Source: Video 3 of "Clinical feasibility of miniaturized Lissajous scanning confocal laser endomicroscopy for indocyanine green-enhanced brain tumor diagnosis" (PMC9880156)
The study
The authors test a handheld confocal laser endomicroscope on cultured glioma cells, mouse brains carrying gliomas, and fresh brain tumour samples from patients, comparing its images with conventional H&E histology.

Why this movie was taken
It is the live-imaging example for a meningothelial meningioma, removed at surgery and examined ex vivo, unfixed and without slides. By the general protocol, tissue was soaked in indocyanine green (ICG) for 5 min, wiped and touched with a 4 mm probe. Single greyscale panel: brightness is near-infrared ICG fluorescence (785 nm excitation, 800-860 nm emission), which is not specific to one cell type. The tissue is uneven, so areas outside the focal plane look black. The system images within 100 µm of the surface, with a field of about 300 x 300 µm, at up to 10 frames per second. No clock or scale bar is visible in the frames supplied; many file frames are repeats. How the probe was moved is not stated.

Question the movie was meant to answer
What tissue architecture and cell features can be seen in real time in this tumour, and how do they vary across the fields viewed?

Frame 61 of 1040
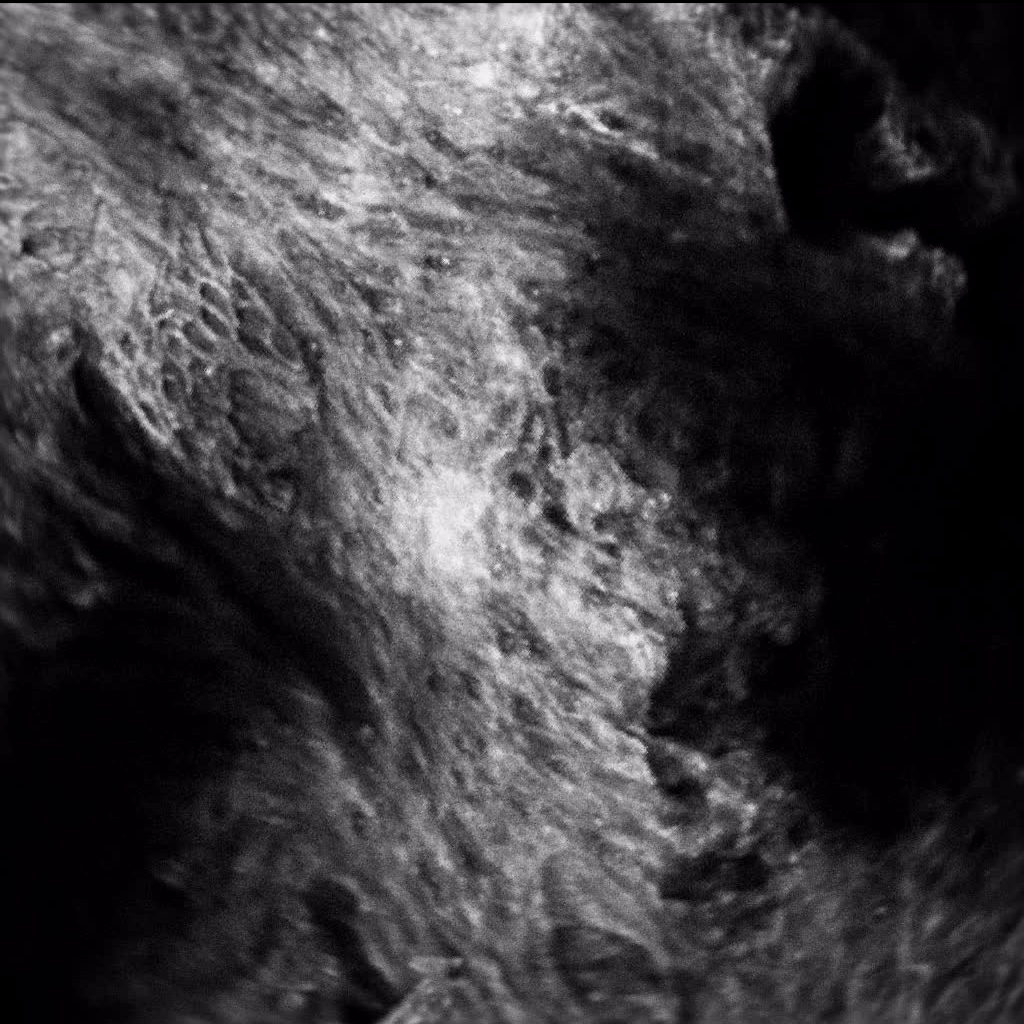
Meningothelial meningioma grows from cells resembling the arachnoid cap cells of the meninges. In histology these tumours typically form lobules and whorls of cells with oval nuclei, whose interlocking processes, joined by desmosomes, blur cell borders into a "syncytium", with collagenous septa between lobules. This piece has been excised, so it has no blood flow. ICG reached it by soaking and, as an amphiphilic dye, probably binds proteins and lipid membranes, so its brightness reports dye access and binding rather than perfusion or tumour identity. The recording asks whether that staining reveals diagnostic architecture without sectioning; differences between fields would mainly sample different tissue, not cells changing behaviour.

Here the tumour shows densely packed, broadly aligned tissue, with fine streaks sweeping diagonally through the field and bending locally. These are probably elongated cells and their processes, though collagen could contribute. Within the sheet, beside a dark cleft, lies a cluster of dark ovals with bright rims, roughly 10 µm across if the field is 300 µm. They fit nuclei that exclude dye within stained cytoplasm, but small cell bodies or cross-cut spaces remain possible. Curved contours hint at lobules, without a convincing concentric whorl. The large black areas may simply be tissue outside the focal plane, so they cannot be read as necrosis or empty vessels.

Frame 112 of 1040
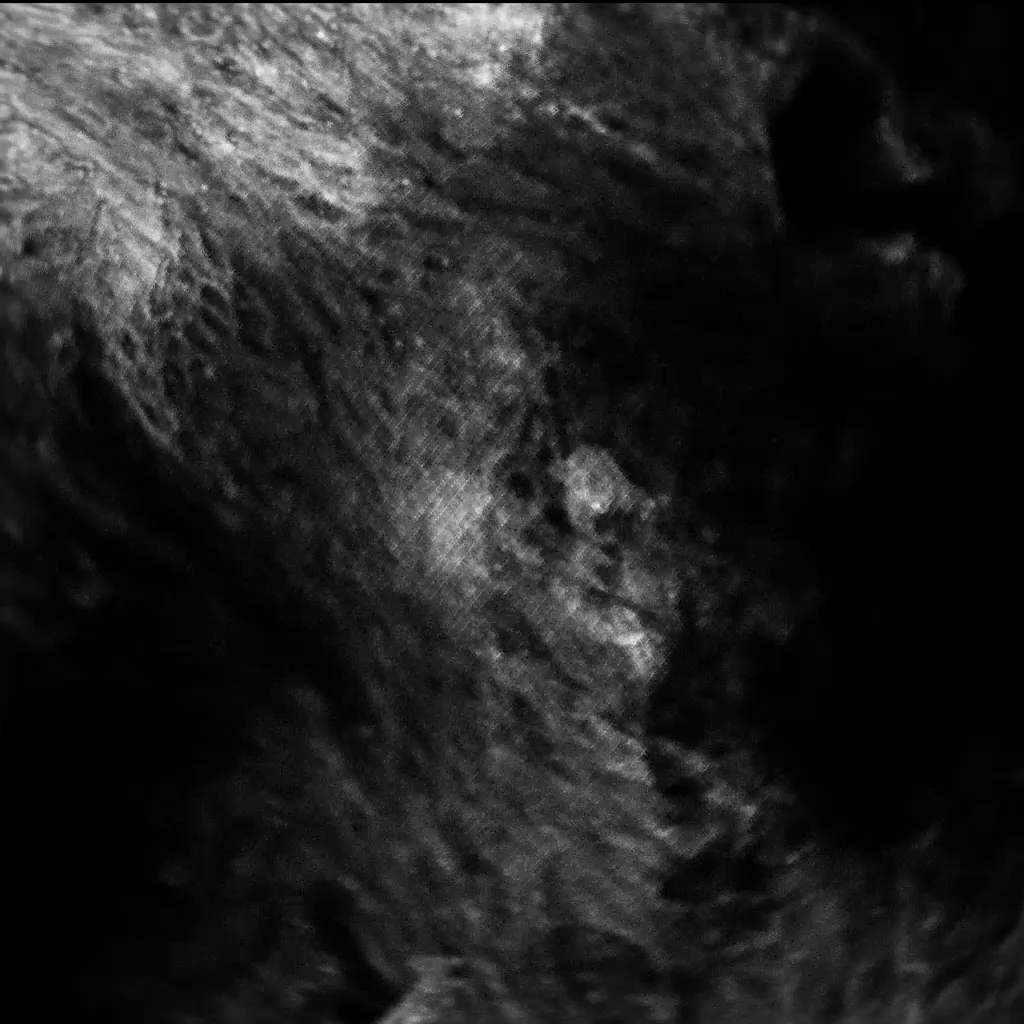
The meningioma's architecture stays in place while the optical section through it appears to change. The dark cleft, the oval cluster and the ragged sheet margin keep their positions, so cells have not visibly migrated or rearranged. ICG fluorescence falls across the central sheet, yet rises at its upper-left end, where a formerly hazy patch now resolves into fine, aligned streaks. Uniform bleaching or dye washout would not brighten that region. A slight change in probe pressure or tilt, bringing another depth of uneven tissue into focus, is more likely. The transient crosshatch probably reflects scan lines from before and after this change combined in one image.

The streaks suggest that the fascicle-like alignment extends into that region, though cell processes and collagen remain indistinguishable. The oval compartments are still there but their rims are fainter, which probably reflects lost focus rather than nuclear change. A rounded, brightly stained clump at the sheet margin now stands out; it could be a small cell cluster, but no whorl is resolved.

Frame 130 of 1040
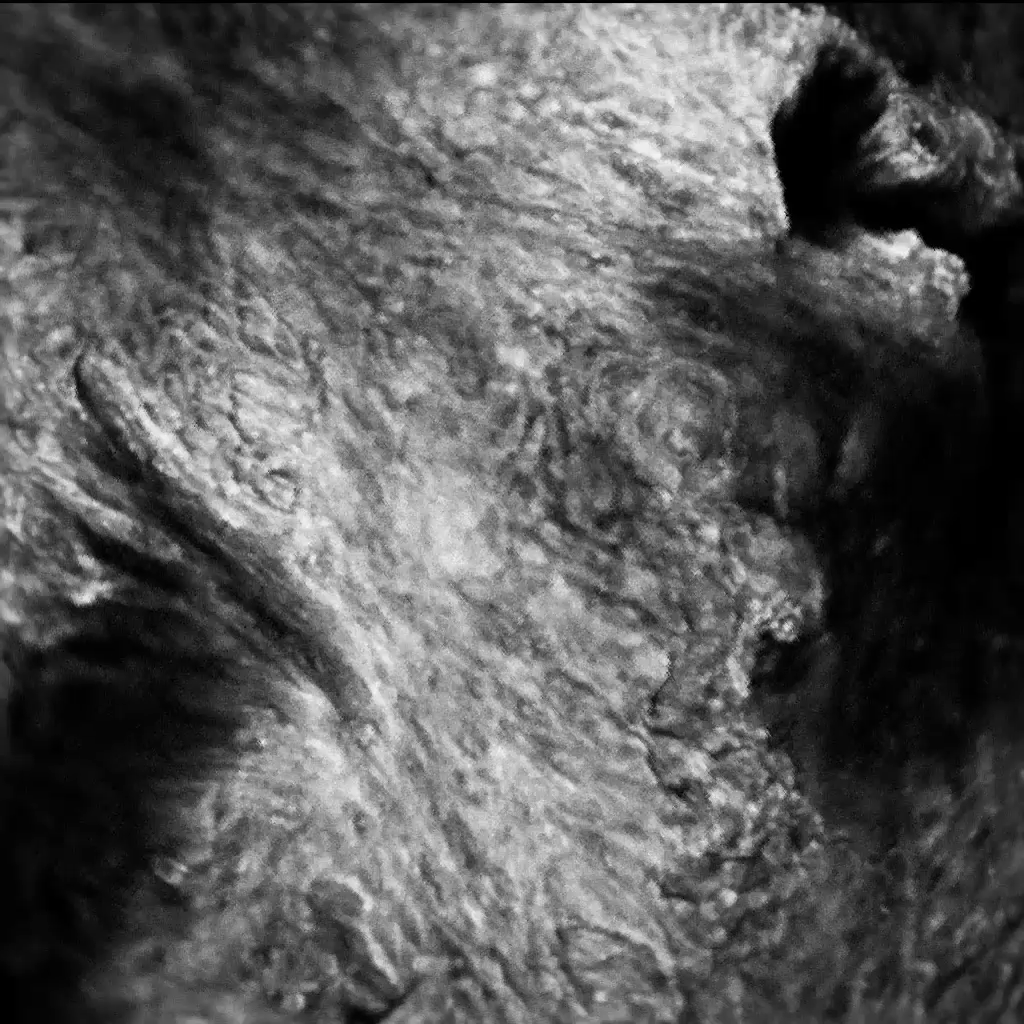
The meningioma now shows its most characteristic architecture so far: near the ragged right margin, several curved layers nest around a small bright core, roughly 30-40 µm across if the field is 300 µm. This is probably a whorl, in which meningothelial cells wrap around one another as arachnoid cap cells can. A small vessel cut across its layered wall could look similar. A second, less complete swirl lies beside the left cleft, where the dark ovals have given way to winding contours.

The cells did not build these patterns in this interval. The cleft and upper-right gap stay in place, while most of the sheet brightens and its upper-left end darkens, fitting another shift in depth or tilt. Tissue now fills much of the formerly black margin, supporting loss of focus there, whereas the sharply edged upper-right gap looks like a real space. Streaks still run alongside the swirls, so aligned and whorled growth appear to coexist.

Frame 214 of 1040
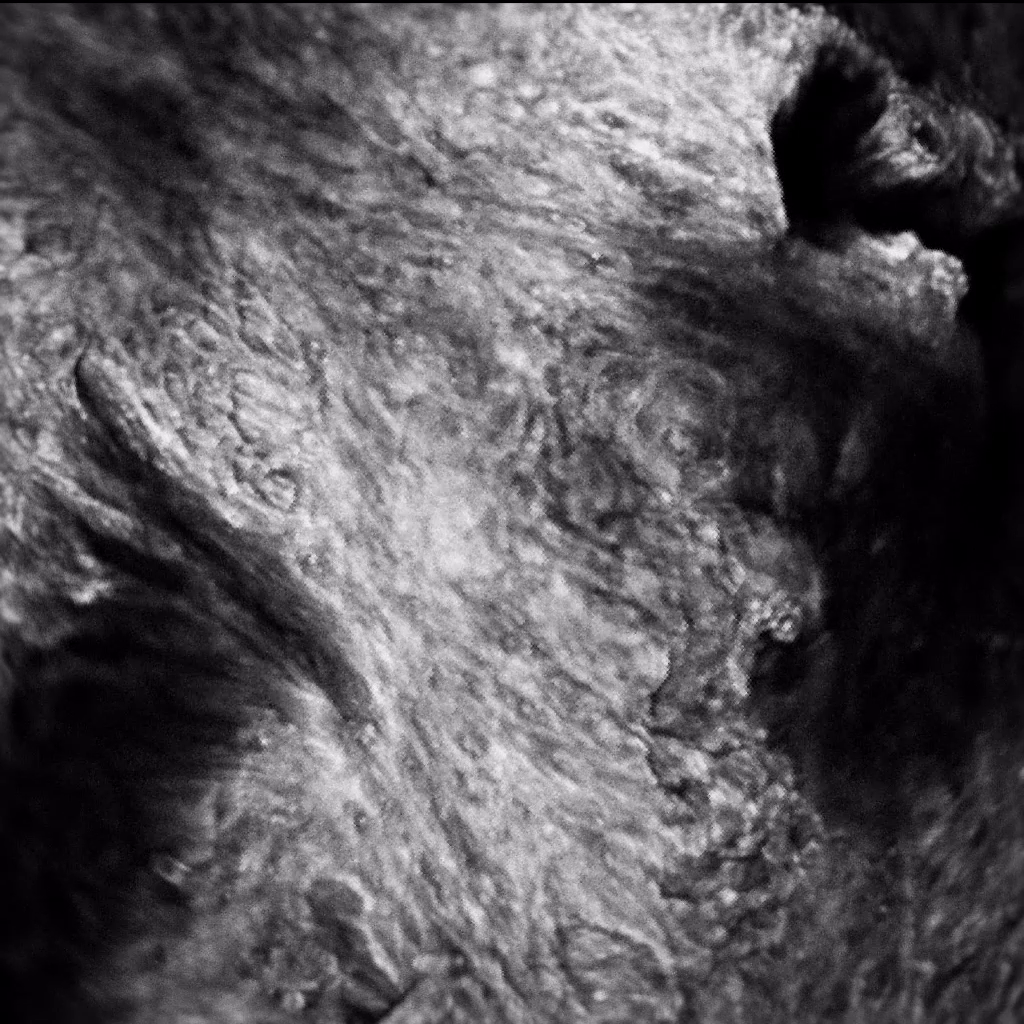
The meningioma's architecture holds still over this interval: the whorl, the swirl beside the cleft, the aligned streaks and the sharply edged gap all keep their positions. Fine texture is slightly crisper and the shaded margins a little darker, which fits a small change in focus or contrast. ICG staining shows no general fade, so bleaching or dye loss is not evident.

This persistence supports the whorl as real tissue structure rather than a passing scan distortion. Its nested layers still surround a bright core with no dark lumen, which slightly favours wrapped meningothelial cells over an open vessel, though a collapsed or dye-filled vessel remains possible. Short dark slits fan out beside it, where the straight streaks meet the curved layers. They could be elongated nuclei excluding dye, or gaps between processes. In meningiomas, desmosomes help hold such interlocked cells together, but individual cell borders and junctions are not resolved here.

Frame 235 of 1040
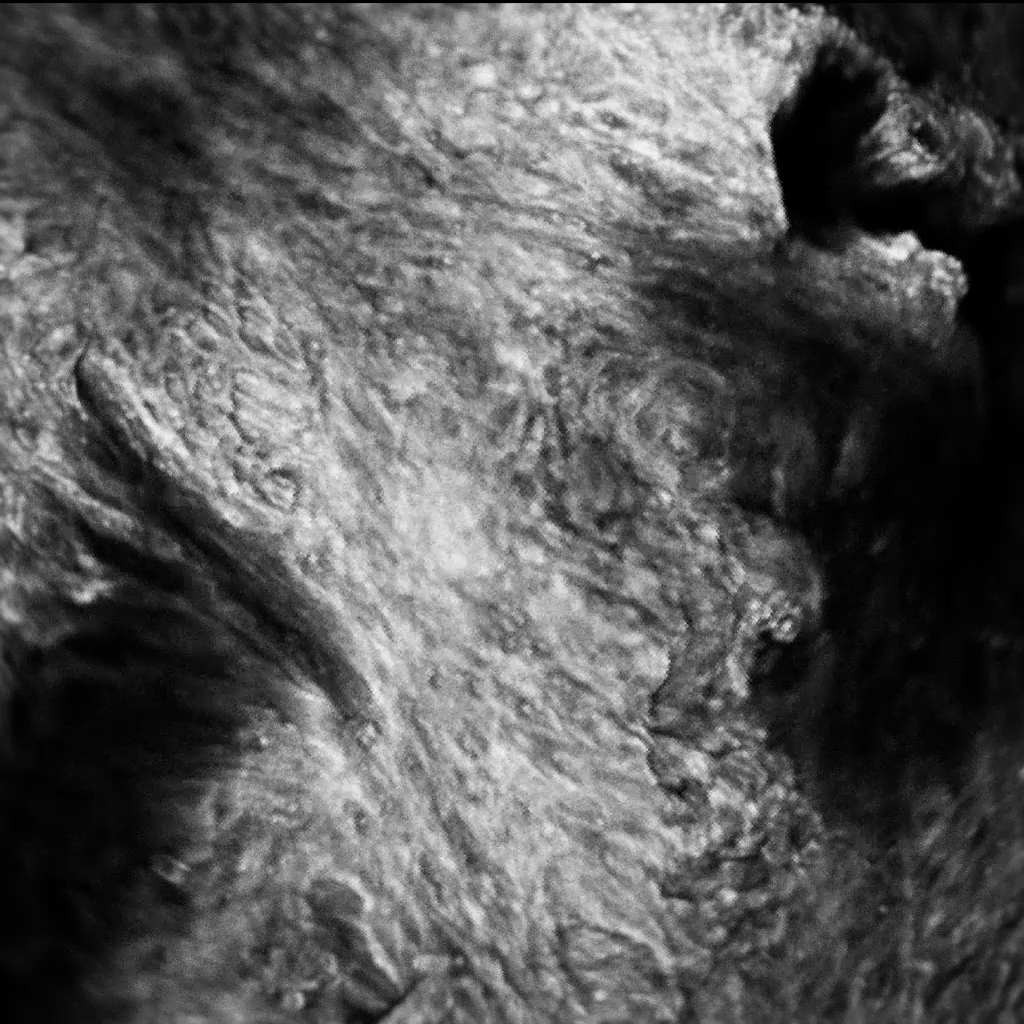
The meningioma shows no visible cell movement or remodelling: the whorl, swirl, cleft and sharply edged gap all hold their positions, and ICG staining keeps its broad pattern. The whorl's core, its outer layers and the neighbouring slits all remain readable. A brief, fine grid dims much of the sheet by about 8% and then clears to the same image, with no shift or rearrangement. Here incomplete Lissajous sampling is the likelier cause, unlike the earlier crosshatch, which accompanied a real change of view and mixed its old and new brightness.

The steady view does refine one structure. The dark cleft, roughly 15 µm wide and more than 100 µm long if the field is 300 µm, contains grey, lengthwise streaks rather than uniform blackness, and the surrounding tissue runs alongside it. It may be a fold, a poorly stained fibrous septum or a collapsed small vessel; without a resolved wall or blood cells, these cannot be separated.

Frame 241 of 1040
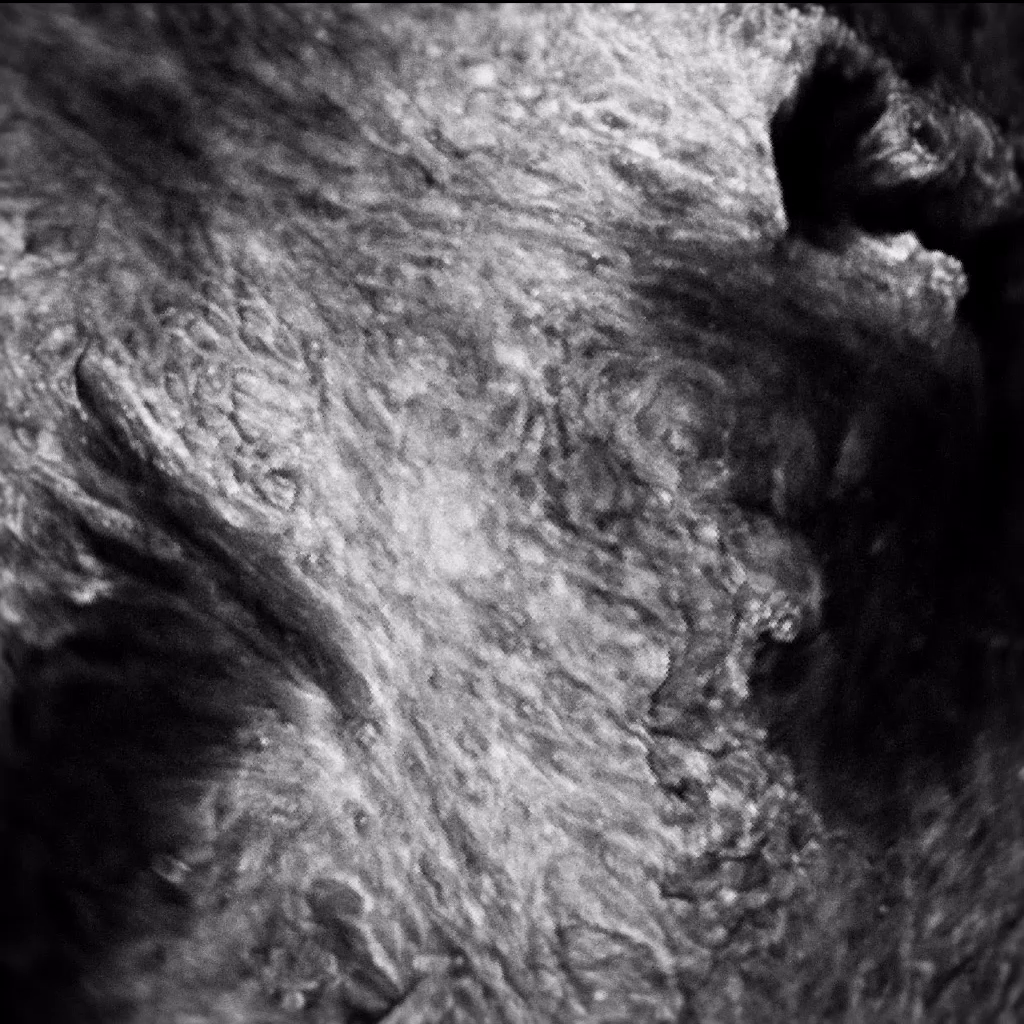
The meningioma did not visibly change over this brief interval: the whorl, swirl, cleft and gap hold their positions. ICG staining keeps its distribution, and the slightly darker shading between structures is no more than a small contrast or focus difference. This fits a piece of tissue held still, with no sign of cell movement or dye loss, though so short a view cannot rule out slow changes.

The stable view does help with cell features. Between the swirl and the whorl, a few faint grey ovals, roughly 10-15 µm long if the field is 300 µm, lie parallel to the surrounding streaks and persist despite the grain. They are probably elongated nuclei, or whole cell bodies, that took up less dye than their surroundings, which would favour a substantial cellular contribution to the aligned tissue. Their borders are too soft to exclude gaps between collagen bundles.

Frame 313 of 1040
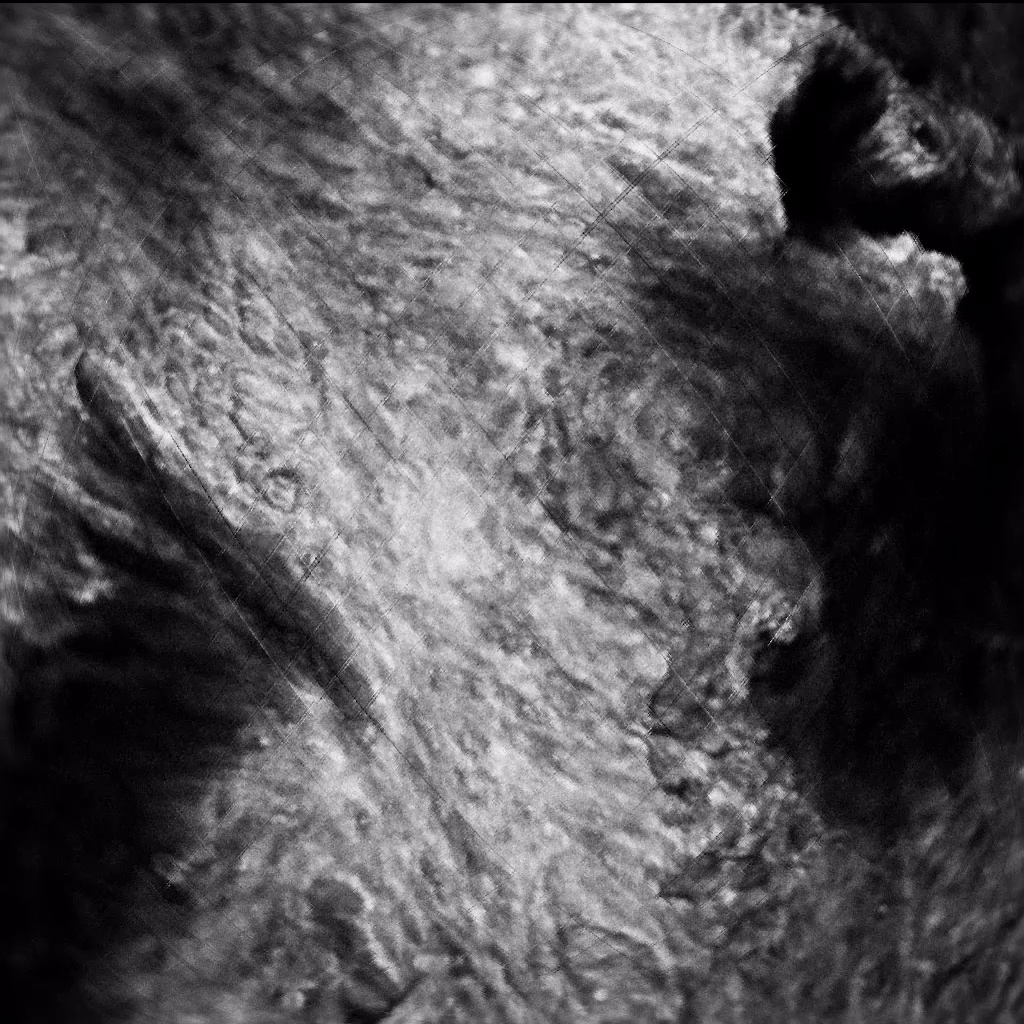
The meningioma shows no cell movement or remodelling: the whorl, aligned streaks, cleft and gap keep their places, and ICG staining neither fades nor spreads. In excised tissue without blood flow, this is consistent with dye that is largely bound, though the view is too short to exclude slow exchange. The whorl's layers look less distinct only in the latest frame, where the crosshatch returns, so this is probably incomplete sampling or a slight movement during the scan rather than cells unwrapping.

One small structure persists within the swirl beside the cleft: a dark, slightly angular contour around a brighter centre, about 10-15 µm across if the field is 300 µm. It could be a single cell enclosed by its neighbours, as in a very small whorl, or a capillary cut across. Without a resolved nucleus, lumen or wall, its identity remains open, and nothing marks it as a calcified psammoma body.

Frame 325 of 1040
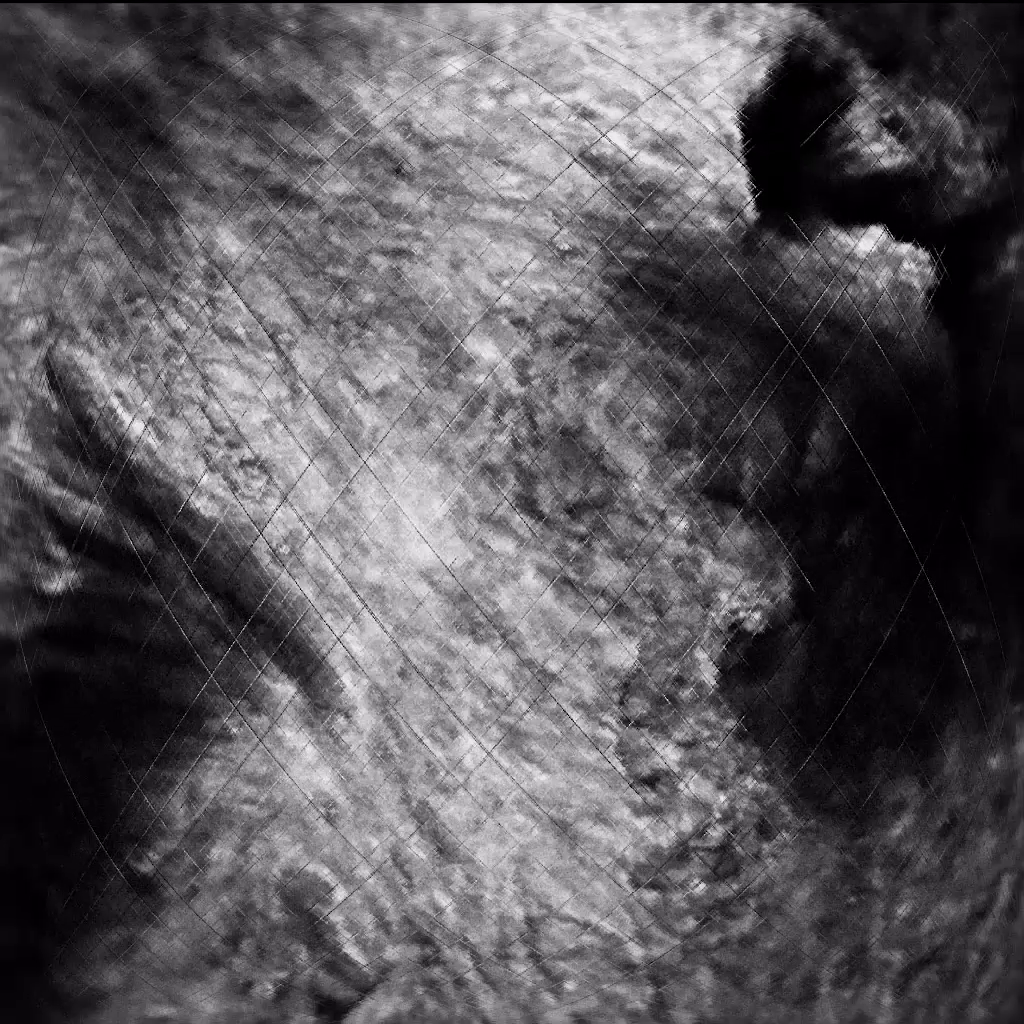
The meningioma tissue moves as one piece relative to the probe, with no cell migration. The cleft, the swirl, the gap and the tissue island beyond it all shift together by roughly 9 µm if the field is 300 µm, and then settle. Migrating cells would move far more slowly and would change their spacing, whereas here the gap and cleft keep the same shape. A small slip of the probe or specimen explains this best, so it does not measure the tissue's stiffness or cohesion.

The small angular contour in the swirl travels with its surroundings, confirming it as a real feature, though its identity is still open. The whorl's layers are harder to trace while scan lines cross them, but bright and shaded tissue keep nearly the same ICG levels as they move. The slip was therefore mainly sideways, with no clear change of depth. The crosshatch peaks along sharp tissue edges during the shift, as expected if views from before and after it are combined.

